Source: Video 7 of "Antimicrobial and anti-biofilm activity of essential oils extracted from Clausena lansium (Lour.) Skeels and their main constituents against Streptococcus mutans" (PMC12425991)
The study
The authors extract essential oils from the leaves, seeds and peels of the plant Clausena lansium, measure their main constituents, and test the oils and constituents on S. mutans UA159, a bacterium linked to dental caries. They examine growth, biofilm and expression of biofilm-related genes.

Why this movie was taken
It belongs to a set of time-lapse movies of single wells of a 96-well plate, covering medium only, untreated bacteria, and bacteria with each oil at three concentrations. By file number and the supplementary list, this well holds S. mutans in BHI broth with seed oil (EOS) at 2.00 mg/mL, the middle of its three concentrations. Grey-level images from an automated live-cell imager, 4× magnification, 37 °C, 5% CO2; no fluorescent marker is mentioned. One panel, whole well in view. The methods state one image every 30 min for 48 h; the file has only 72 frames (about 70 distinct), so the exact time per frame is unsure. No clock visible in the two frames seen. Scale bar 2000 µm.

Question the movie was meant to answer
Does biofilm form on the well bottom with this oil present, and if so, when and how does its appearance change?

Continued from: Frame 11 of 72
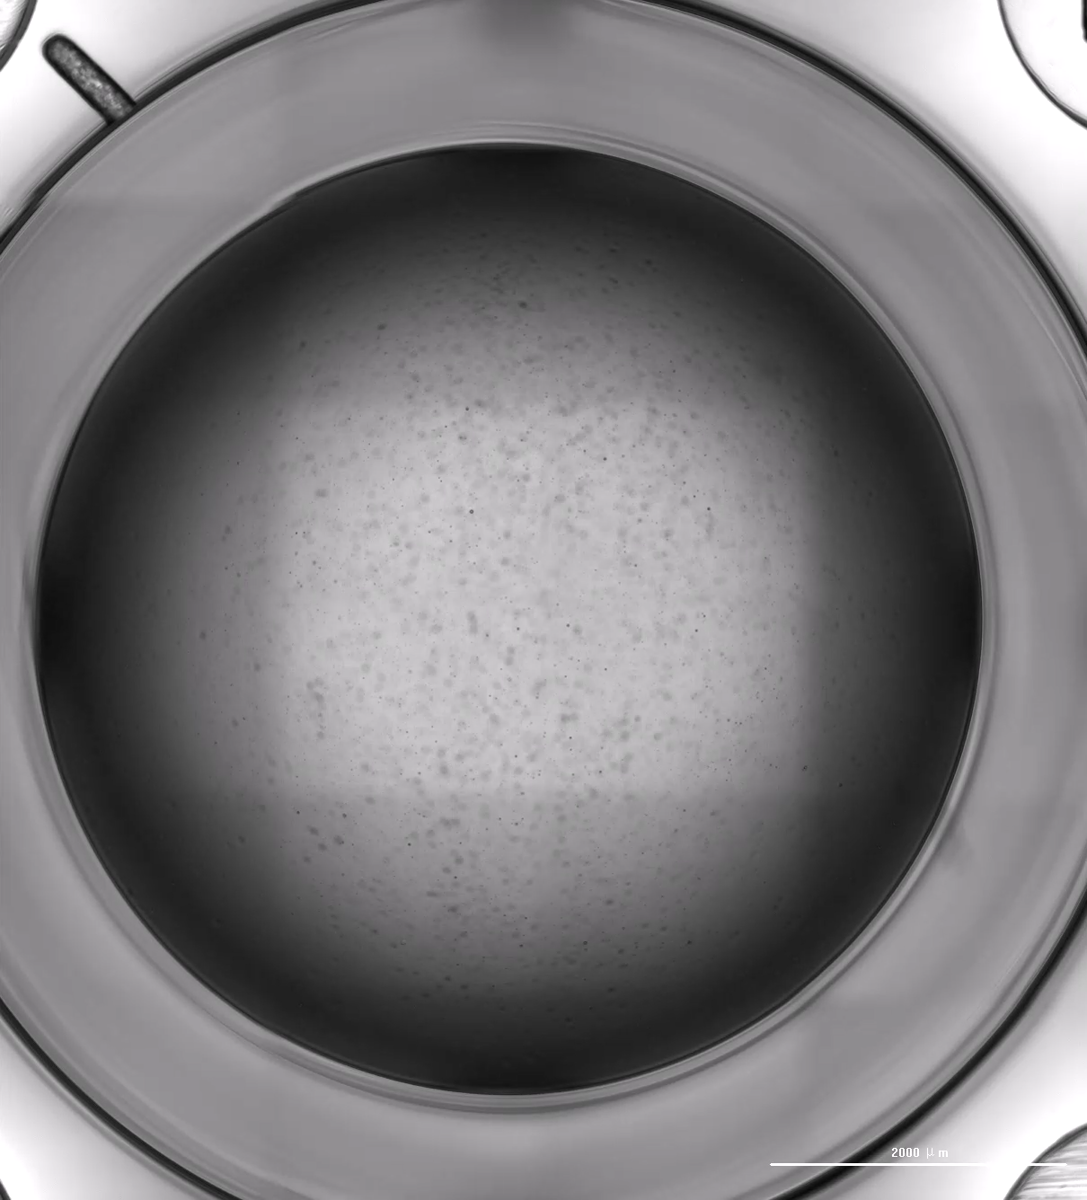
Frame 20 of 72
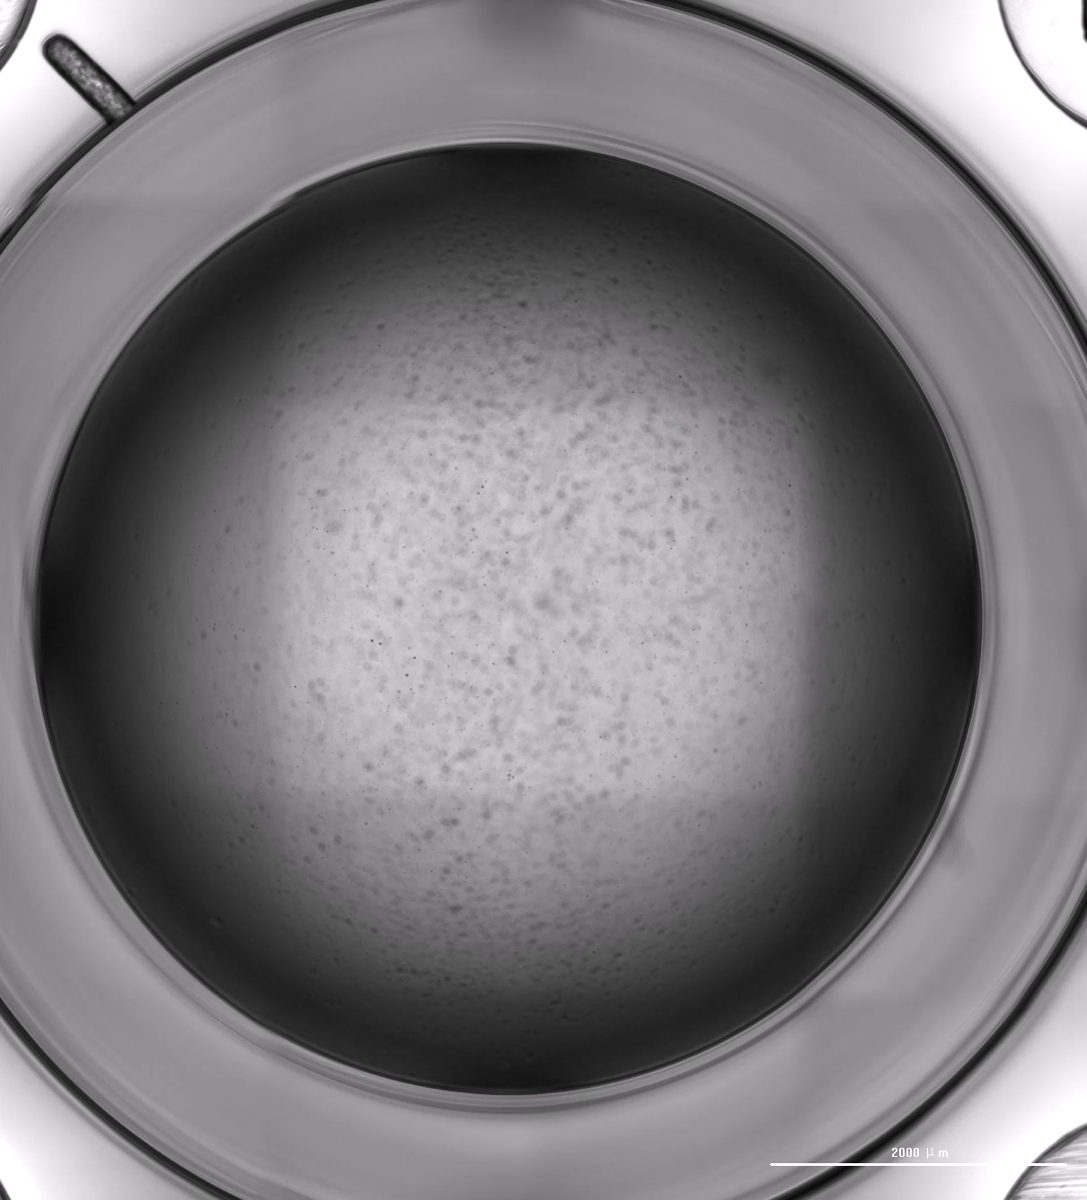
The well is slowly accumulating soft-edged material, but Streptococcus mutans has still not formed a continuous biofilm. Soft spots become more numerous over the interval and crowd into a loose mottling across the central well, densest above its centre, while a broad, faint patch emerges near the centre toward the end. The increase is gradual and sustained, so a one-off focus change is now a weaker explanation than I suggested earlier.

Growing or settling bacterial clumps could produce this, but so could oil droplets rising and coalescing at the liquid surface. Toward the margins the spots are flattened along the rim, to roughly two thirds of their length, while those at the centre are about as wide as long. Such foreshortening suggests that they lie on the curved meniscus or are seen through it, rather than on the floor.

The group left of and below the centre persists. The elongated spot also keeps its place until late in the interval, then becomes hard to separate from the mottling crowding around it. Sharp specks still shift but become fewer. The broth remains nearly as transparent, although the untreated well has long been opaque by now, so bulk growth is strongly restrained under the oil.

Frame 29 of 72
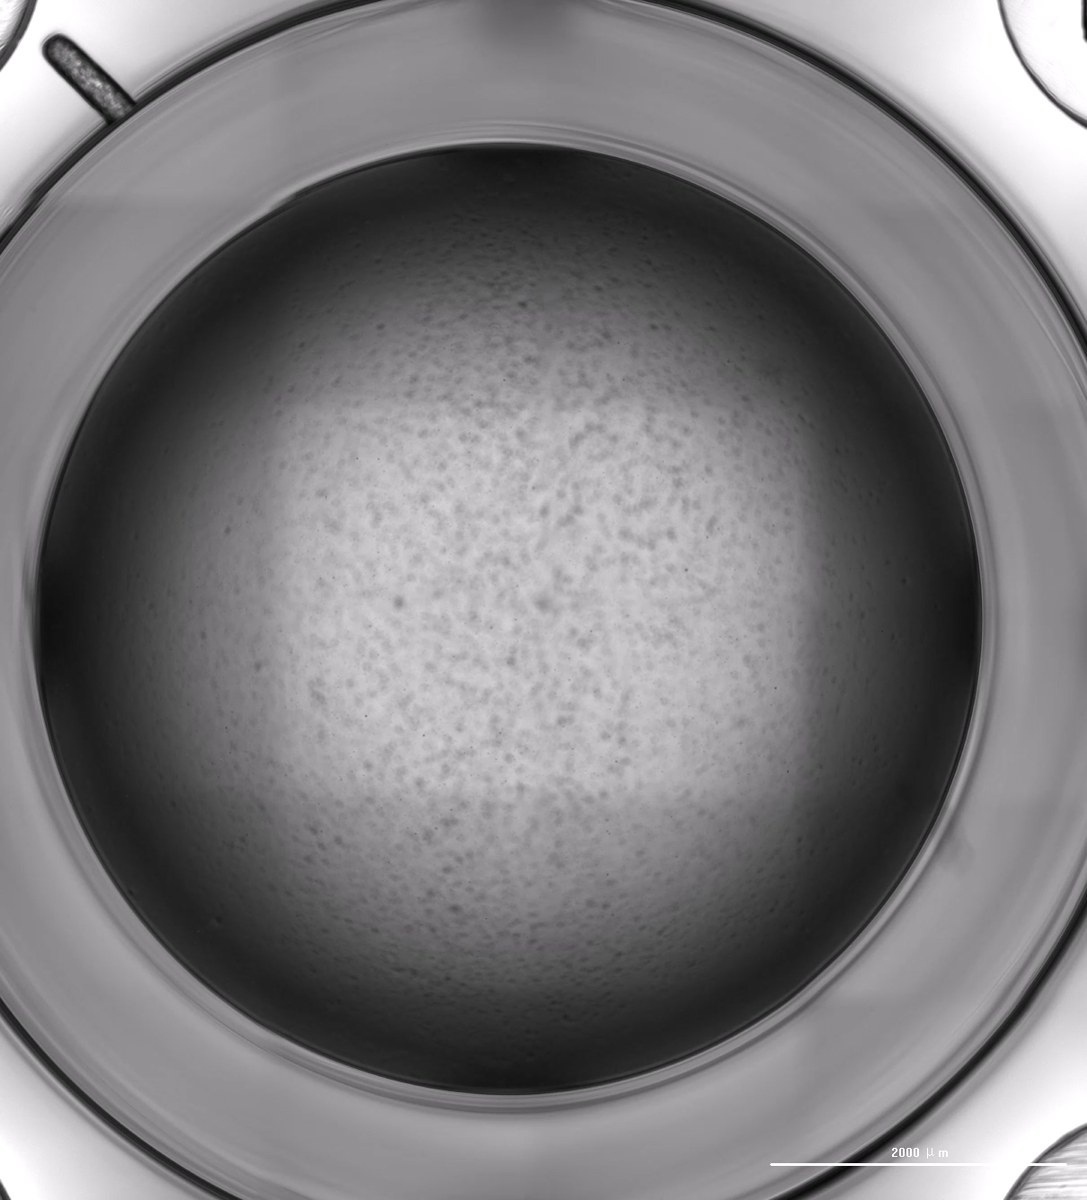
The well is shifting from loose particles toward a nearly fixed deposit, but Streptococcus mutans has still built no recognizable continuous biofilm. Sharp, mobile specks thin out to a few, while most soft spots, including clusters above the centre and the broad central patch, keep their places. The particles have probably settled, risen out of focus, stuck or merged with other material. One soft spot left of the centre darkens in place early on and then changes little, so it may be a clump or droplet gaining material, although its neighbours do not enlarge with it.

The mottling is unlikely to be ordinary lid condensation, because the medium-only well and the 4.00 mg/mL well stay free of it, while the 1.00 mg/mL well has it too. It is not simply a matter of oil dose either. A deposit in which oil droplets and bacterial clumps are pinned together, perhaps at the curved liquid surface, fits better, but single wells cannot prove this. The broth transmits about as much light as before, so dense growth is still not evident, and with the untreated well opaque this is best read as inhibition by the oil.

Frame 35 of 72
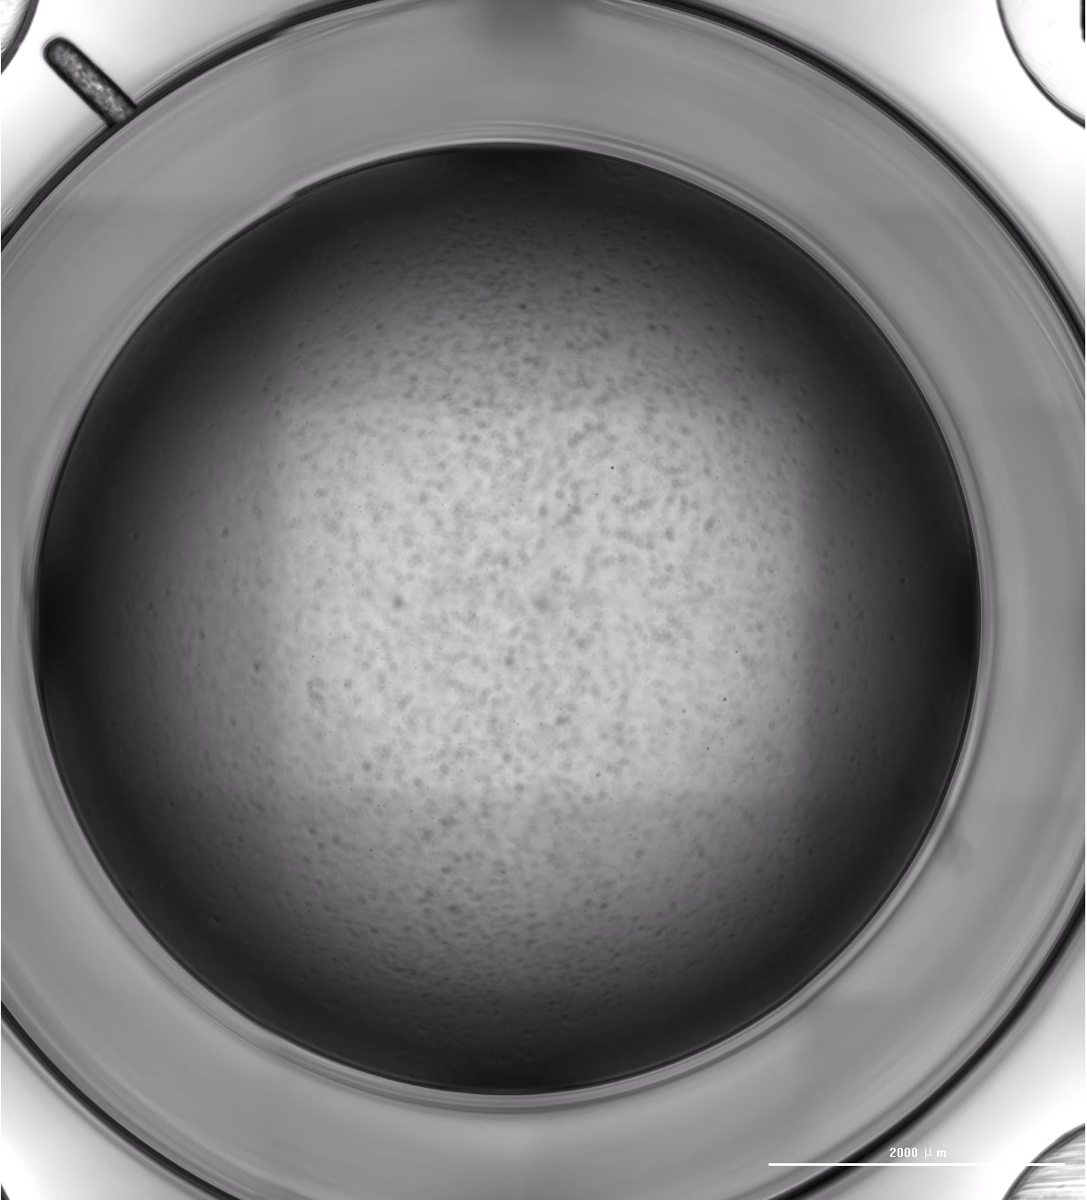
The well is close to a standstill, and Streptococcus mutans has still built no recognizable biofilm. Most soft spots, including the dark one left of the centre and the clusters above it, keep their places without clearly enlarging or joining, so this deposit is not expanding like a growing bacterial layer; stuck clumps, pinned oil or a mixture of both remain possible. The few sharp specks still change position between frames, so some particles remain loose and no matrix is visibly capturing them.

The central broth passes about as much light as before. If images were taken roughly every half hour, the culture is now many hours old, and the untreated well became nearly opaque within the first ten or so frames. Growth suppressed in the presence of the oil, perhaps through membrane damage, is therefore far more plausible than a normal lag, although a thin or weakly contrasting layer could be missed.

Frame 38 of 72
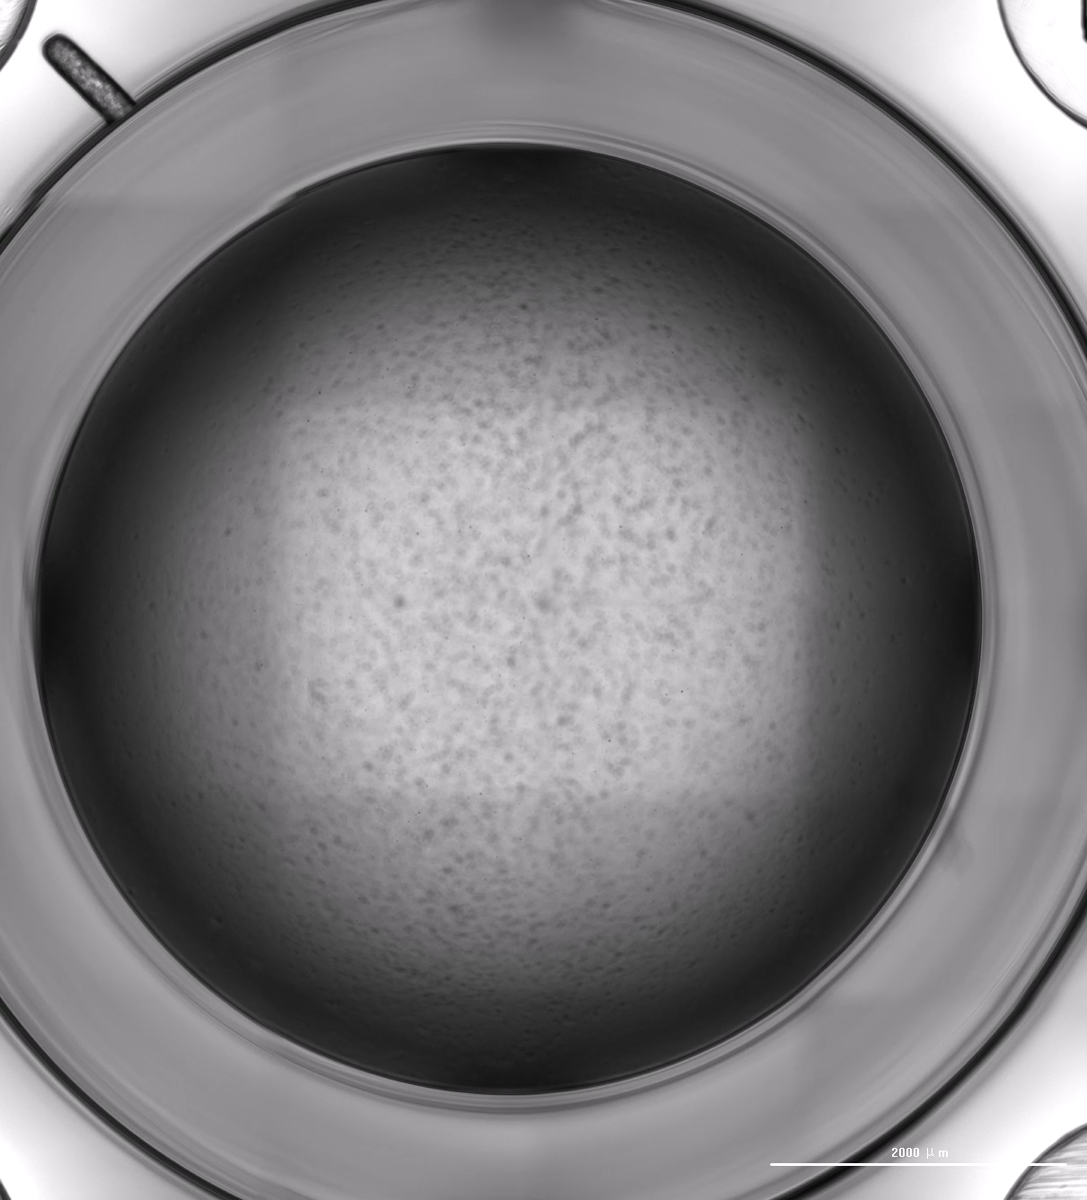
Streptococcus mutans has not visibly changed the well over this short interval, and no biofilm can be recognized. The dark soft spot left of the centre, the group below it and the clusters above the centre all keep their places without enlarging or bridging. Dividing microcolonies held in place would be expected to widen or merge over time, so this material looks more like a static deposit of stuck clumps or pinned oil.

The few sharp specks again fail to match from frame to frame, and the two conspicuous dark ones right of the centre are gone from their places. Some particles therefore still move freely, with no sign of a matrix capturing them. The central broth remains about as transparent as before, which continues to favour restrained growth under the oil, although it cannot tell killed cells from living cells that have stopped dividing, or rule out a thin layer of low contrast.

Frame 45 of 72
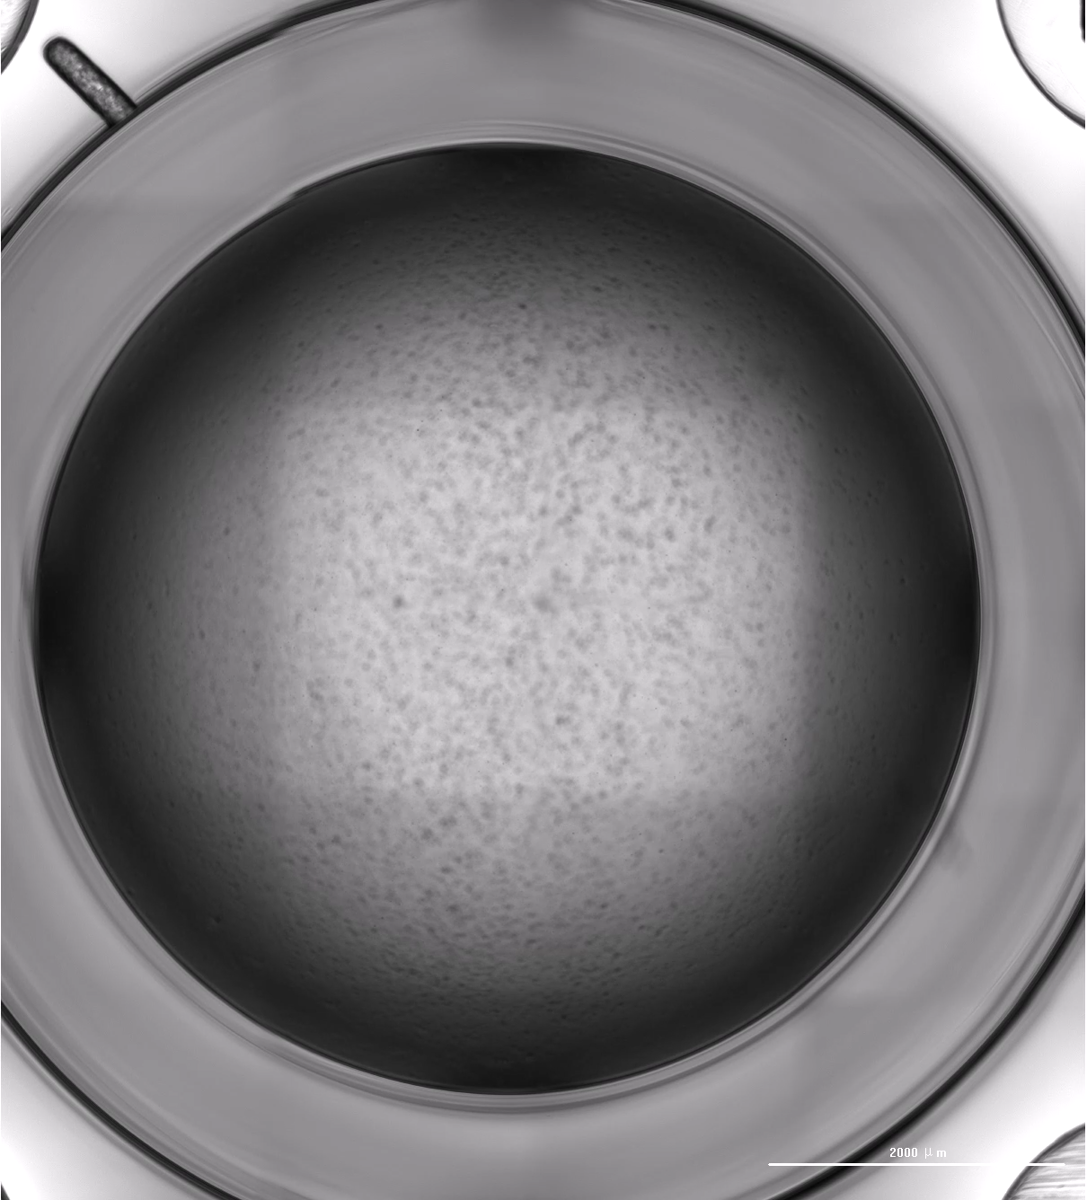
Streptococcus mutans has still built no recognizable biofilm, and the well stays almost static. The dark soft spot left of the centre, the broad faint central patch and the clusters above them keep their places without widening or bridging, so nothing fixed here behaves like a dividing microcolony. That does not settle what the spots are, since stuck bacterial clumps and pinned oil would both stay put.

The few sharp specks again turn up in different places from one frame to the next, so some particles remain loose and uncaptured by any matrix. They continue a slow decline under way since early in the culture, with only a few left in the central broth, so most loose particles have by now settled, stuck or merged.

The central broth passes about as much light as before. At roughly a day of culture, if the stated interval holds, this continues to favour growth held back by the oil, since the untreated well has been opaque for most of that time.

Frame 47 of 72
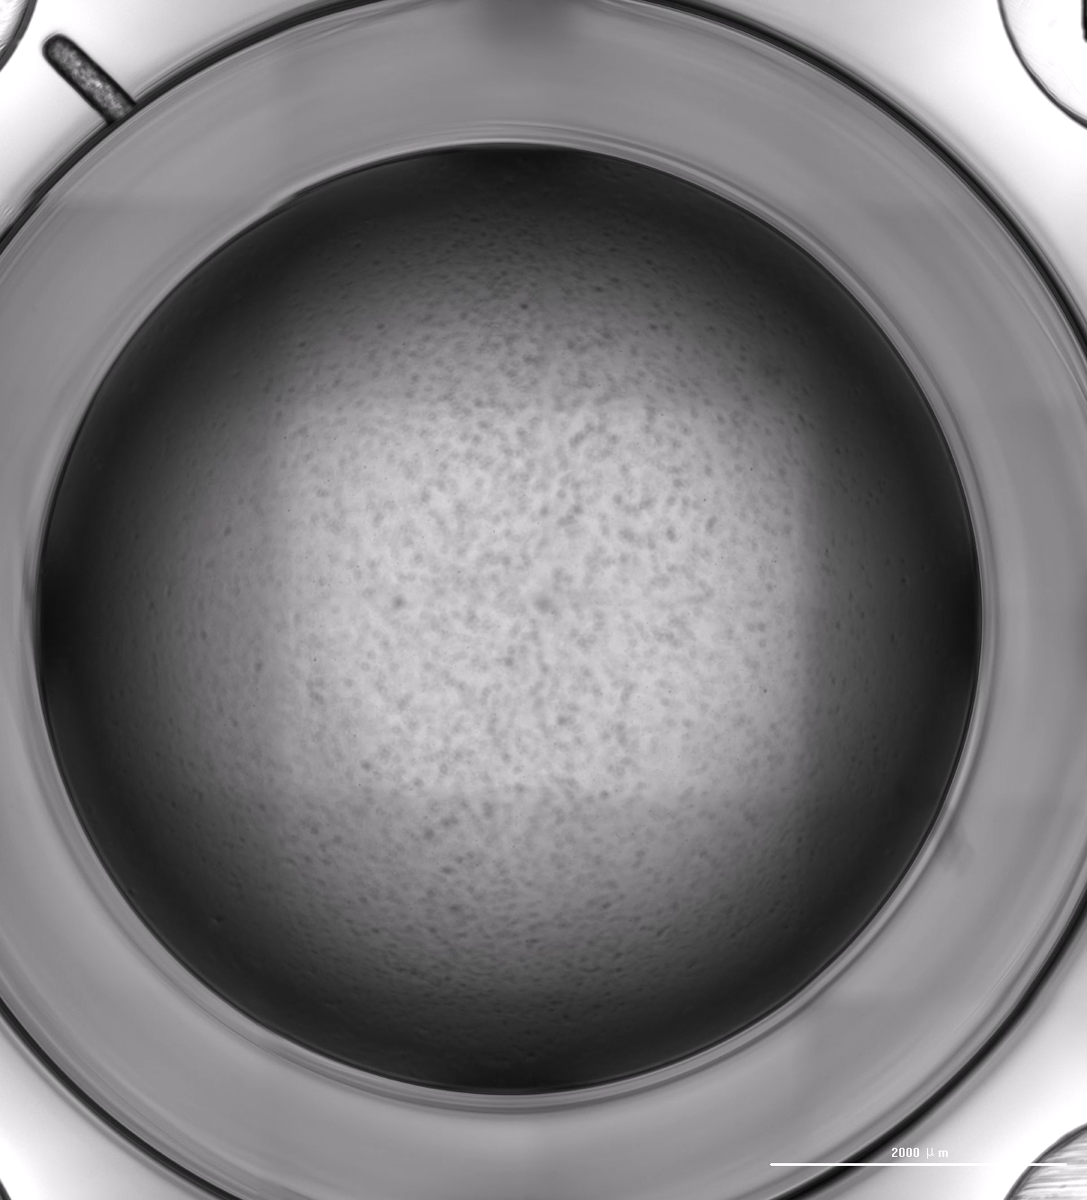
Streptococcus mutans did not visibly change the well over this short interval, and there is still no recognizable biofilm. The soft spot left of the centre, the faint central patch and the surrounding mottling keep their places and strength without widening or joining, so nothing suggests a deposit that is growing, dissolving or detaching.

The few sharp specks again fail to match between frames, so some particles remain free of any matrix, and the central broth is about as transparent as before. Growth therefore still appears restrained, without showing whether the cells are dead or merely arrested. If survivors remain, gradual loss of volatile oil constituents could in principle let them resume division later; nothing here yet suggests such regrowth.

